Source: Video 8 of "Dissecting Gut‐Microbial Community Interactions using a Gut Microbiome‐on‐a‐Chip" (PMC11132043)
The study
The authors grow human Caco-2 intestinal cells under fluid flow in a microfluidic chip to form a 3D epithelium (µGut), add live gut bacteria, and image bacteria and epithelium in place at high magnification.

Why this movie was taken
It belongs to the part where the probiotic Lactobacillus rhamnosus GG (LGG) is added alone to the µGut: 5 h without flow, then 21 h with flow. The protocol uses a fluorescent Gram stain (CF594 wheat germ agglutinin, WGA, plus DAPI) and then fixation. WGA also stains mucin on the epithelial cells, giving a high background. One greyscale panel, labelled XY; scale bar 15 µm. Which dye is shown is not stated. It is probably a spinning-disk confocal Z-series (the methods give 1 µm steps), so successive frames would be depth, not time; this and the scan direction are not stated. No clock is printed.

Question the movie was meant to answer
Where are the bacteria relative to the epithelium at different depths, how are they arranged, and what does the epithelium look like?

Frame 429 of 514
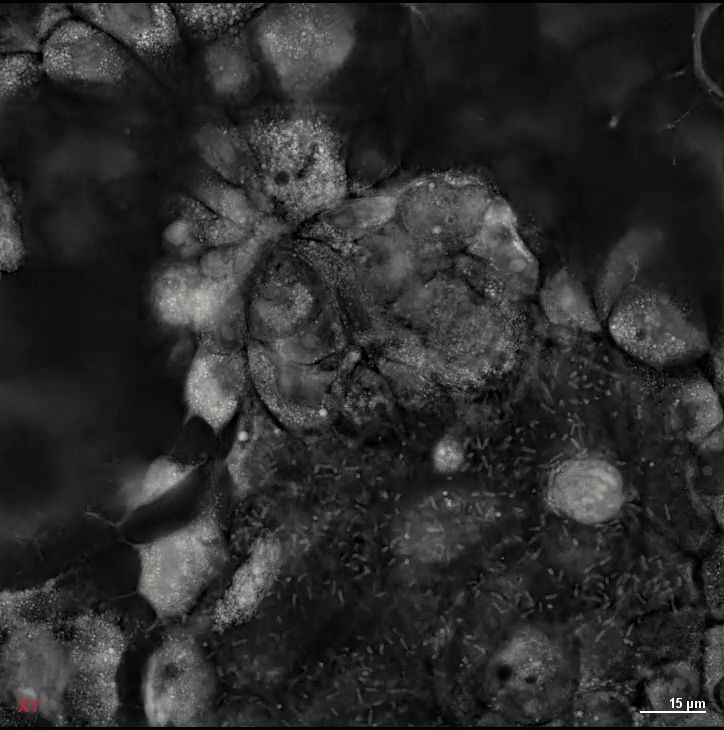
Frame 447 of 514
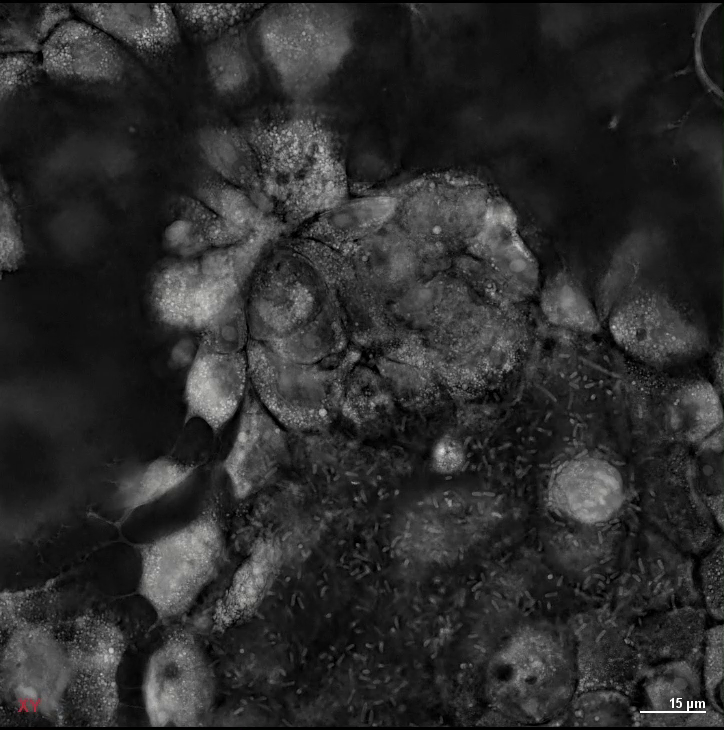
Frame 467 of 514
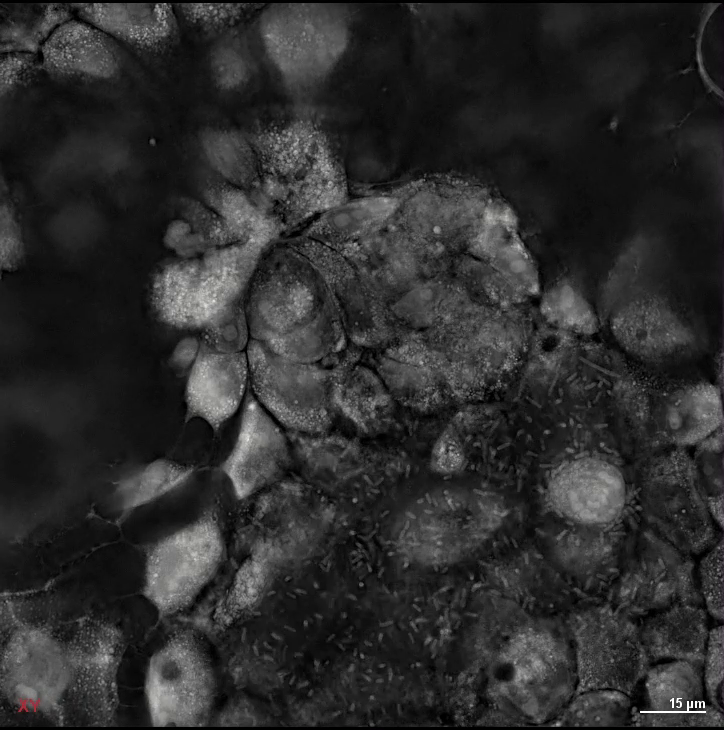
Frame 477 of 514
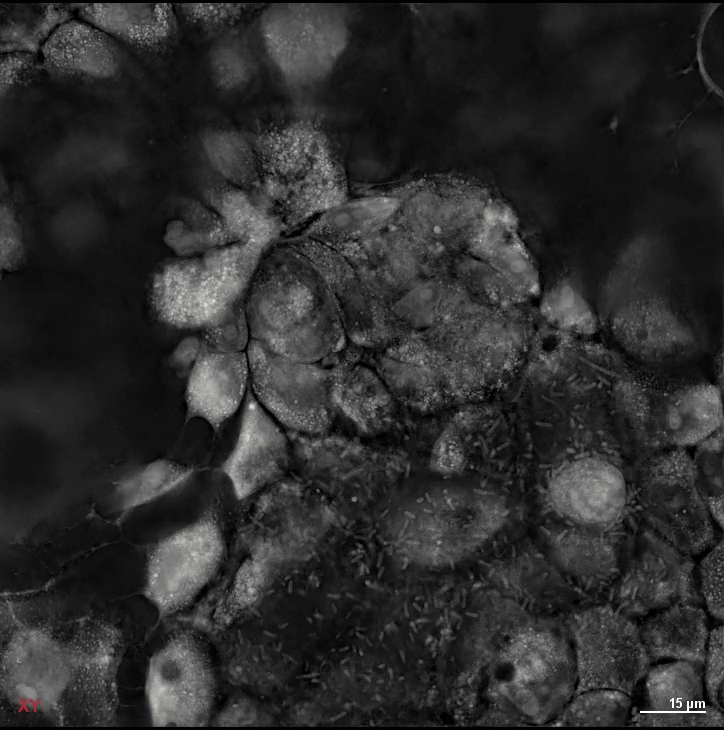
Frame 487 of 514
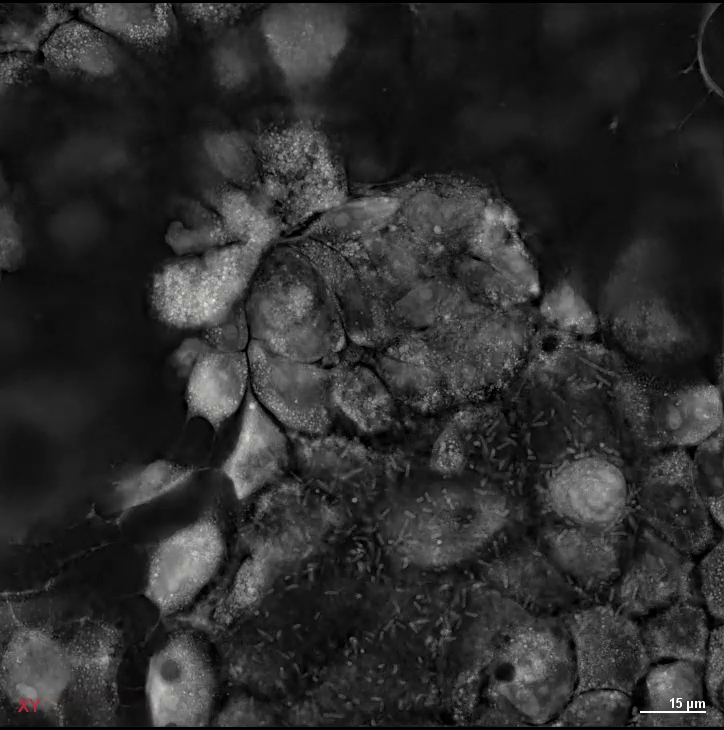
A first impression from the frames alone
Bacteria near a cell are held while bacteria in the open move, within the same planes. Seen: at the same picture-to-picture steps, roughly nine in ten bright points over the oval floor cell and around the textured body keep their places, while in the open middle often fewer than half do (about six in ten at the last step). A focus step is common to both areas, so it cannot by itself explain the difference. Known: LGG binds mucus through pili, but the species is not named in this movie. Inference: contact or near contact with the surface layer immobilises bacteria by binding, gel trapping or settling. Some matched points over cells are cell granules, which inflates the held fraction.

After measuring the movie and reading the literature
Bacteria near gut cells stay; open ones move
In one live gut-on-a-chip focus scan, about two thirds of the rod bacteria beside or over human gut cells were at the same place in the next picture, against about a quarter in one open part of the same pocket, so most of the open bacteria were probably moving.

What cannot be tested comes first. The film has no clock, no fixed or inert-rod control and no sister movie that resolves live rods, and the open area is one lane in one field. The cause of holding is untested.

The film asks where bacteria lie on a living gut epithelium. Its card reads 'Movie R1, real-time live imaging', and another file is the LGG video. LGG, its pili and the fixed Gram-stain protocol therefore have no footing here. Figure 2 of the paper shows that other rods, GFP-E. coli, were also grown on this tissue; the species stays unknown.

The scan has about 30 planes, each shown for 9-10 frames, with almost no sideways shift. Over the last nine steps, 110 of 385 open rods were found again at the same place and angle, against 58 of 99 in a dark crevice, 82 of 120 in a nearby patch, 163 of 260 over the oval cell and 157 of 269 at the textured body's margin; chance is about one in ten. Each of these areas beat the open lane in eight or nine of nine steps. Patch correlation and contrast matching agree.

Near cells, about half of the rods survive two to three planes; in the open most are gone after one. A focus step should remove resting rods alike in both, so motion in the open is the simplest reading, at about 0.82.

Several results narrow this. Granules in cells link at 0.67 and pass a stricter shape filter, so the oval-cell number is not safe; the crevice and patch carry the case. Holding falls gradually with distance, from 0.72 inside bright cells to 0.29 beyond 50 pixels, and less steeply with another mask; this is not a sharp contact zone. A corridor close to cells links at only 0.46 and oval rods on dark background at 0.33. The rise with depth is confounded because the whole pocket rises. Open rods that link once link again less than those near cells (0.48 against 0.69-0.73), so there may not be two clean classes. A weak excess of short moves in the open cannot be ruled out, and no common drift was found.

The paper shows attachment to mucin in still images and, in what I read, no mobility. Hindered bacterial motion in epithelial mucus was tracked before (PMC6861317). What is left is one live case of an expected kind: real, of modest interest, best followed by single-plane time-lapse with inert rods.

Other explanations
1) Focus step only, rods fixed: about 0.08. Against: different survival in the same planes. For: no clock; step unstated; rod tilt and depth layering in the open were not measured. 2) Granules counted as rods: partly true over the oval cell (granular field 0.67, strict filter 0.81); does not explain the dark crevice, where rods are plain by eye (a check picture). 3) Low contrast in the open: contrast-matched and detector-free tests keep the gap. 4) Compression copying: would favour false holding in dark areas, yet the darkest open part links 0.05 (n=42, about chance). 5) Stage drift: excluded. 6) Bulk flow in the open lane, shelter near cells: a common displacement was looked for; the best non-zero peak over nine steps was z 2.9, below the zero-shift peak (7.1) and below spurious peaks over the oval (4.6), and single-step peaks had no common direction. So no steady drift within 40 px is seen; faster or variable flow remains possible. 7) Crowding or gel in crevices rather than cell contact: open, about 0.3.

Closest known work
Nearest opened: PMC6861317 (passages): tracked P. aeruginosa over HT29-MTX cell mucus and S. enterica in mouse mucus and found mucus stiffening hinders displacement; same idea of hindered motion near epithelium; different cells, known motile species, true time-lapse. Left as new: only that one live Caco-2 chip pocket shows fewer position changes near cells than in its open lane. PMC11132043 (opened): same chip, attachment in still images. PMC9586479 (passages): live spinning-disk imaging of pathogens in a Caco-2 gut chip; amoebae mix diffusive classes and settle. PMC11702969 (passages): end-point adhesion of L. plantarum and ETEC in Caco-2 mucus. PMC7112236 and PMC5038030: search results only, not opened.

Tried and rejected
Low-threshold detector lowered all rates. Whole-pocket patch correlation dominated by cell texture. Strict shape filter meant to drop granules: did not, 117 granular-field objects passed. Small steps in the open: against a shifted control, pairs at 1.5-3 px are 1.59 in the open but also 1.62-2.37 near cells; at 3-6 px open is 1.09-1.21 where near-cell areas are mostly below 1 (0.69-1.04). So my earlier 'no excess' was too firm: a weak share of short moves is possible and no step length can be given. Background brightness as closeness: darkest fifth 0.41, others 0.58-0.65, granule-contaminated. Oval rods on dark background link only 0.33 (n=18), against a simple oval-cell rule. Brightest-background part of the open box links 0.57 (n=56). Crevice fell to 0.33 at one step (n=12).

